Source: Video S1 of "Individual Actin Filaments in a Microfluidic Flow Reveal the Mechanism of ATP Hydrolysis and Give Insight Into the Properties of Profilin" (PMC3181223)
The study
The authors use purified proteins, with no cells. Rabbit muscle actin, a fraction of it labelled with Alexa488 (12% as standard), is flowed over spectrin-actin seeds stuck to the glass of a microfluidic chamber. Filaments are held to the glass only by the pointed end, at the seed; the barbed end is free. The chamber allows the solution to be changed quickly, to study the link between filament dynamics and the nucleotide bound to actin.

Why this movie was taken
It illustrates the method on one filament. Liquid flows from left to right. The filament is first in a solution containing actin monomers (6 min, one image every 30 s, TIRF microscopy), then in buffer with no actin (12 min, one image every 20 s, epifluorescence). The imaging mode and frame interval therefore change partway through. Brightness is the fluorescent actin; contrast was enhanced. Single panel, no printed clock or scale bar. The exact actin concentration is not stated for this movie.

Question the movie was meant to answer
How does the length of one actin filament change over time in each solution, and at what pace?

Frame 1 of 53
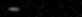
A single actin filament hangs from a spectrin-actin seed on the glass, with its pointed end held at the seed upstream and its barbed end free in the flow. In other work on muscle actin, ATP-bound monomers add to the barbed end at about 10 per µM per second, and each adds roughly 2.7 nm of length. The subunits then hydrolyse their ATP, release the phosphate more slowly, and age into ADP-actin, which leaves the barbed end faster than ADP-Pi-actin does. Since the seed blocks the pointed end, any length change should come from the barbed end alone. The movie will first supply monomers, then remove them, so the pace of shortening can report which nucleotide state the subunits hold as they reach the tip.

The filament is now short and lies along the flow, so it has probably only begun to elongate, with the monomer solution present. Its labelled subunits, a minority of the total, form one continuous stub at the upstream side, with empty glass downstream for it to grow into. The stub is only a few times longer than its blurred width, so optical blur makes up part of its apparent length. One frame cannot show the growth itself, or which nucleotide the subunits carry.

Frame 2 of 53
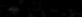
The filament is still anchored at its seed and shows no measurable elongation over this interval, nominally 30 s. Its faint signal covers about the same stretch as before, but it is so close to background that the free barbed end cannot be placed well. At roughly 10 subunits per µM per second, 30 s in 1 µM actin would add about 0.8 µm, so growth may have been missed here rather than stopped.

The actin signal fell steeply along the whole stub, which does not look like subunit loss: a filament normally loses subunits from its ends, so it would shorten rather than fade evenly. Most likely the filament, held only at one end, swung away from the glass, because TIRF excitation decays within a few hundred nanometres of the surface. A focus or illumination lapse would look similar. Bleaching is also possible, but brightness returning along the same stretch would argue against it. Only length, not brightness, can report assembly here.

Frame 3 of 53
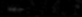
The filament has begun to elongate by adding actin monomers at its free barbed end. Its signal now reaches about two-fifths farther downstream than in the previous frame, while the upstream end has stayed at the seed. That one-sided gain fits assembly at the barbed end with the pointed end blocked. A filament merely straightening in the flow could add some apparent length, and with so faint a tip, one interval gives only a rough pace.

The dimmer stretch partway along is probably chance spacing of the minority labelled subunits, or a segment lifted slightly from the glass. It is unlikely to be a break, because a severed piece should be carried off by the flow.

The filament is still dim, which weakens my earlier idea of a brief swing away from the glass. Bleaching alone fits poorly too, since the newly added part is no brighter than the old, so a lasting change in illumination or focus is more likely.

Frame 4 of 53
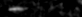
The filament keeps elongating, most likely by adding ATP-actin at its free barbed end. Its signal now reaches roughly a fifth to a quarter farther downstream, while the seed end stays put within blur. The absolute gain is similar to that over the previous interval, as expected if a steady flow holds the monomer concentration constant: addition depends on that concentration, not on filament length. Two intervals with a faint tip cannot yet establish a constant rate.

Actin signal has returned along the older part as well as the new, so bleaching did not cause the dimming. The background brightened too, so a field-wide lapse in illumination or focus is likeliest, but it was temporary, not lasting as I suggested. The earlier dim stretch has filled in, which confirms the filament was unbroken. The fainter tip probably holds few labelled subunits by chance, or swings slightly off the glass, where TIRF excitation weakens.

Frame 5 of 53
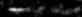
The filament probably goes on adding actin at its free barbed end: its faint tip reaches roughly a tenth to an eighth farther downstream, while the seed end has not moved within blur. This gain looks slightly smaller than the last one, but the difference is within the uncertainty in placing the tip, so it does not show that addition is slowing. A separate patch of signal lies almost in line beyond the tip, but a dark gap and similar patches elsewhere suggest background fluorescence rather than more filament.

The older, seed-side part has brightened most, and new subunits cannot explain that, since they join only at the far end. This stretch probably lies closer to the glass, held by the seed, while the freer tip rides higher in the weakening TIRF field. Sparse labelling also contributes: at 12%, a blur-sized stretch of about 250 nm holds only around 11 labelled subunits, so chance alone makes it uneven.

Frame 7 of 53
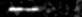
The filament keeps adding actin at its free barbed end, reaching nearly two-fifths farther downstream over two intervals, nominally 60 s, while its seed end stays put. The gain per interval is about the same as when growth first became clear, so the smaller gain in my last note was probably a misplaced faint tip rather than slower addition. A roughly constant pace fits a fixed monomer supply.

The older filament also keeps its own pattern: two brighter stretches near the seed and a dimmer one beyond them hold their distance from the anchor. Subunits are therefore not being inserted along its length or at the pointed end; the new ones join beyond this pattern.

The former tip region has brightened strongly although its subunits were already in place, so sparse labelling alone cannot explain its earlier faintness. This stretch probably now lies closer to the glass, in stronger TIRF excitation, though a focus change could contribute.

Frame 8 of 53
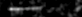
The filament is still adding actin at its free barbed end, reaching about an eighth farther downstream while its seed end stays put. That gain is close to the average over the two intervals before, so the pace still looks constant as the filament lengthens, as expected when one barbed end draws on a steadily renewed monomer supply. The last stretch veers slightly off the flow axis, probably thermal bending of the untethered end, which adds a small error to the measured length.

Actin signal drops along the whole filament, most clearly in its outer half, yet the filament remains continuous and longer, so this is not subunit loss. Background patches are as bright as before or brighter, which argues against a field-wide lapse in illumination. More likely the outer filament has risen out of the strongest TIRF excitation, while the seed keeps the anchored end near the glass. This fits the height fluctuation I suggested in the last note, although a focus shift could contribute.

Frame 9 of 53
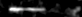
The filament goes on adding actin at its free barbed end, reaching roughly a tenth farther downstream, while its seed end stays put. Relative gains shrink as the filament lengthens; the absolute gain is only slightly below the last one and within the uncertainty of placing the tip, so addition still looks steady. The tip has swung back in line with the flow, which supports a thermal bend in the last frame; straightening adds very little length.

Actin signal has recovered along the whole filament without a matching rise in background, so the dimming was not subunit loss. Because the seed-held end brightened strongly too, my idea of a rising outer filament is insufficient, and a focus change probably contributed.

As the tip gains fresh ATP-actin, older subunits near the seed are probably becoming ADP-actin: in other work, phosphate release has a half-time of minutes. Fluorescence cannot show this gradient; shortening later may.

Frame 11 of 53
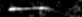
The filament keeps adding actin at its free barbed end, reaching about a seventh to a quarter farther downstream over two intervals, nominally 60 s; the range reflects a tip that fades gradually. The earlier pace falls within it, so addition still looks steady, and the seed end stays put within blur.

Midway, the outer half dimmed until its tip could not be placed, while the seed-held part stayed bright. The outer half then returned brighter and longer, slightly bowed off the flow axis. Losing and regaining subunits that fast is implausible, so the free part probably rose out of the strong TIRF excitation and settled back. This revives the height explanation that my last note called insufficient, though focus may still contribute.

The brightest outer stretch now lies where the filament was only moderately bright, and the older middle has dimmed. Brightness is therefore a poor marker of fixed positions, which weakens my earlier use of its pattern to exclude insertion along the filament; the blocked pointed end and known actin chemistry remain the better arguments.

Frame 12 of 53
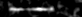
The filament is probably still adding actin at its free barbed end, but this interval barely tests it. The tip is now bright and ends sharply, about a tenth farther downstream than the clear part of the last frame, yet no farther than the faint tail seen beyond it. Growth therefore lies between nearly nothing and about the usual pace. If addition stayed steady, most of that tail was background and the lower estimate in my last note was the better one.

The outer half has lost its bow and lies straight along the flow, probably with its end closer to the glass in stronger TIRF excitation, although a chance cluster of labelled subunits or a background patch could also brighten the tip. The brightest outer stretch sits slightly nearer the seed than before, which fits changing height or focus better than subunits moving along the filament. A dim stretch has appeared partway along, but the downstream part remains in line instead of washing away, so the filament is almost certainly unbroken.

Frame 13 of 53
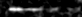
The filament has most likely gone on adding actin at its free barbed end: the outermost signal in line with it reaches just under a tenth farther downstream, close to the earlier average gain per interval. If so, addition was probably also steady over the last interval, which could not test it.

This reading depends on the outer stretch belonging to the filament, because a dim gap now separates it from the seed-held part, and patches farther downstream are similarly bright. A break inside the gap, with the piece washed away and background left in its place, cannot be excluded. Still, some faint signal bridges the gap, and the outer part probably just rose out of strong TIRF excitation, as it has before. The dim stretch nearer the seed has filled in, confirming continuity there.

At 30 s per image, the nominal 6 min of monomer supply ends about now, but no shortening can be claimed yet.

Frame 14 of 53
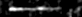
The filament is unbroken and has probably kept adding actin at its free barbed end, its tip reaching about 6% farther downstream while the seed end stays put. That gain is close to or slightly below the earlier average, within the uncertainty of a faint tip, so there is no sign of slowing. Growth needs free monomers, so they were probably still present for at least much of this interval, and the nominal 6 min of supply has not clearly ended.

Actin signal now runs continuously across the former gap, which settles the doubt in my last note. Had the filament broken there, regrowing the outer part in one interval would have required roughly four to five times the usual pace. Most likely that stretch had lifted and has settled back toward the glass, into stronger TIRF excitation. The segment just upstream of the gap brightened sharply too, which fits a change in height or focus rather than new subunits, since those join only at the tip.

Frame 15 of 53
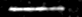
The filament has most likely kept adding actin at its free barbed end, its now well-defined tip reaching about 6% farther downstream, much like the last interval. Brighter signal can widen a blurred end, but the seed end brightened nearby without spreading measurably, so blur explains little of the advance. Part of the gain may instead be older filament that was too faint to see before. No shortening has begun.

Actin signal rose along the whole filament and became about twice as even, while the background fell roughly fourfold. New subunits at one end cannot do that, and neither settling closer to the glass nor better focus should empty the background so sharply. Most likely the imaging has switched to epifluorescence, which depends little on height, and free labelled monomers may be washing out, which would also lower the background. The planned 12 min at 20 s places the start of imaging in buffer only about two frames later, close enough to agree. The imaging change and the solution change need not coincide exactly, so the end of the monomer supply is less certain than the change of imaging mode.

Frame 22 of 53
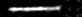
The filament has stopped growing and is now losing subunits from its free barbed end, so the supply of monomers has almost certainly ended. The tip barely moves for about the first three intervals after the last note, then retreats toward the seed, leaving the filament roughly 7% shorter while the seed end stays put. Signal along the rest is much steadier than before, as expected in epifluorescence, so height-related fading explains little of this loss. The switch therefore probably came near frame 15 or 16.

Shortening seems to speed up: over the last four intervals it runs at about two-fifths of the earlier growth speed, though a splayed, wobbling tip makes each step uncertain. In other work, ADP-Pi subunits leave the barbed end slowly and ADP subunits several per second. The slow start therefore probably reflects young, phosphate-bearing subunits at the tip; as phosphate is released, and older subunits become exposed, more of those leaving carry ADP. Incomplete washout of monomers could also slow the start.

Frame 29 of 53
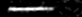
The filament is losing actin from its free barbed end faster than before, most likely because more of the departing subunits now carry ADP rather than ADP-Pi. It shortens by 12-13%, rather more than one and a half times the loss over the previous seven intervals, while the seed end stays put. No single retreat looks large enough to suggest severing.

The tip withdraws slowly over the first three intervals, no faster than just before, then nearly twice as fast, at a little over half of the earlier growth speed. The speed-up is therefore uneven from step to step, and clear only when several intervals are averaged.

Two things probably act together: the filament keeps ageing, and depolymerization exposes subunits made earlier. A gradual speed-up would fit phosphate leaving subunits independently along the filament. A sharp ADP-Pi/ADP boundary reaching the tip should instead give an abrupt change, and with such uneven steps a single change of speed would look much the same here. Slow monomer washout now explains less, since shortening still speeds up minutes after the probable switch.

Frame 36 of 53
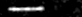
The filament has kept losing actin from its free barbed end and is about 20% shorter, while its seed end stays put. Its average pace is close to that of the last few intervals before this, again about 60% of growth speed, so shortening may be levelling off. Individual steps are uneven; a small one midway and a large one shortly before the end do not show pausing or breakage, because chance clusters of labelled subunits and a faint, tapering tip shift the blurred end.

A plateau is expected once nearly every departing subunit carries ADP: roughly seven minutes after the probable switch, most phosphate should have been released. In other work, ADP subunits leave at about 5-6 per second, which would put earlier growth near 9-10 per second and the supply at probably about 1 µM actin. A plateau alone cannot separate random from boundary-like phosphate release.

The seed-side label pattern roughly persists, as end-only loss predicts. A faint patch left beside the retreating tip was already there, so it is probably background, not a severed piece.

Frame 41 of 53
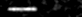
The filament is still losing actin from its free barbed end, and its pace has probably reached a plateau. It is about 20% shorter, while the seed end stays put. That is the same fraction as in the last note, but over five intervals instead of seven. Because the filament started shorter, though, the absolute loss per interval is only around 10% higher, at 60-70% of growth speed. One end shedding subunits should do this: its rate depends on the tip's chemistry, not on filament length.

The last two steps look larger than the first ones, but a wobbling tip and uneven labelling could cause this, and no step is big enough to suggest severing.

If growth was steady, the departing subunits joined around frame 7 or 8, making them roughly 12 minutes old. With phosphate release having a half-time near two minutes in other work, nearly all should now carry ADP, leaving little room for further speed-up.

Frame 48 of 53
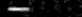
The filament keeps losing actin from its free barbed end and is now about 25% shorter, while its seed end stays put. It lost roughly a quarter less per interval than in the last note, at about half of growth speed. Averaged over both stretches, however, the pace nearly matches the one before them, so the filament is probably on a steady plateau and the last note's slightly faster loss was likely tip-placement error.

Still older subunits are now leaving without any speed-up, as expected if they are nearly all ADP-actin already. The slower average comes mostly from one interval, between frames 45 and 46, in which the tip does not measurably retreat; shortening then resumes. That might be a pause of about 20 s, but a faint tail trailing from the tip there, and uneven labelling, could hide a normal loss.

The bright label cluster at the tip disappeared first, and the next one inward then dimmed as the tip reached it, while signal nearer the seed persisted. That order supports loss from the end, without visible severing.

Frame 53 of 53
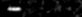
The filament keeps losing actin from its free barbed end and is a little over a third shorter, with its seed end still in place. Its pace over these five intervals is roughly three-quarters to four-fifths of growth speed, faster than in the last note. Averaged over both stretches, however, it again comes to about 60%, so ADP-actin is probably still leaving at a plateau rate. The possible pause in my last note now looks more like uneven labelling: a large first step recovered much of the missing loss. The dimmer outermost stretch has gone, and a brighter label cluster nearer the seed now forms the tip.

The filament is back near its early length, about a quarter of its peak. If growth was steady, the subunits now leaving are some 18 minutes old. In summary, growth was roughly steady, then shortening began slowly, sped up over the first three to five minutes and levelled off. A smooth rise, as expected if phosphate leaves independently along the filament, describes this shortening no better than one abrupt change of speed about three minutes after the switch, so this single filament cannot decide. In other work, many single filaments together indicate random release (PMC10643162).

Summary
A spectrin-actin seed blocks the filament's pointed end, so only the free barbed end should gain or lose actin. Times are uncertain by about a minute, because the frame count does not exactly match the stated schedule. With monomers supplied, the filament grew from a short stub to about five times that apparent length by frame 15 (about 7 min). Growth looked roughly steady once it could be followed, from frame 3. Much of the dimming along the filament was probably height or focus change in TIRF, since the "lost" stretches returned too fast to be regrown. At frame 15 the signal evened out and the background fell about fourfold, which probably marks the change to epifluorescence.

After the supply ended, probably near frame 15 or 16, the filament shortened from its tip: hardly at all until frame 18, slowly until about frame 25 (about 10 min), faster by frame 29 (about 12 min), then at a roughly steady average to frame 53 (about 19–20 min), when about a quarter of its peak length remained. The likely reason is that slowly leaving ADP-Pi-actin turned into faster-leaving ADP-actin as phosphate was released.

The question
The movie answers this partly: direction and relative pace are clear, absolute rates are not. In monomer, the filament grew at a similar pace over frames 1–7 and 7–12, about one starting length every 1.5–2 min. In buffer, it lost length at roughly a quarter of growth speed over frames 15–22, a little over two-fifths over 22–29, and about 60% over 29–53. The later plateau is an average; individual steps are uneven. Without a scale bar or stated concentration, I cannot measure subunits per second. Assuming 5–6 per second for ADP-actin, growth would be about 9–10; a lower published rate in plain buffer, 3.6 per second (PMC10692737), would make it about 6. The switch moment is the weakest point, because imaging mode and interval also change there.

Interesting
1. Shortening about doubles in speed over the first minutes in buffer. A constant rate describes it poorly. Random phosphate release along the filament fits well, with a half-time near 75 s, but one abrupt change of speed about 3.5 min after frame 15 fits equally well. Confident of the acceleration; this filament alone does not favour a random over a boundary-like mechanism. Elsewhere, averages of many filaments speed up gradually over a few minutes, and release is stochastic (PMC10643162). Slow monomer washout could contribute early. Test: average many filaments, time the washout with a dye, vary growth time, and add phosphate to the buffer, which should slow shortening.

2. Shortening steps are irregular, with no measurable loss between frames 45 and 46 and a large loss between 48 and 49. Label clustering and a faint tail at the tip are the likeliest causes; a brief pause from light-damaged or labelled subunits is possible. Low confidence. Test: image faster, varying light dose and labelled fraction.

3. The filament's outer part repeatedly faded and recovered in TIRF, probably because it rides higher than the seed-held end. Moderate confidence, since focus may contribute. Such motion might report stiffness, which could differ with bound nucleotide. Test: measure height and bending at several flow rates, comparing ADP-Pi with ADP filaments.

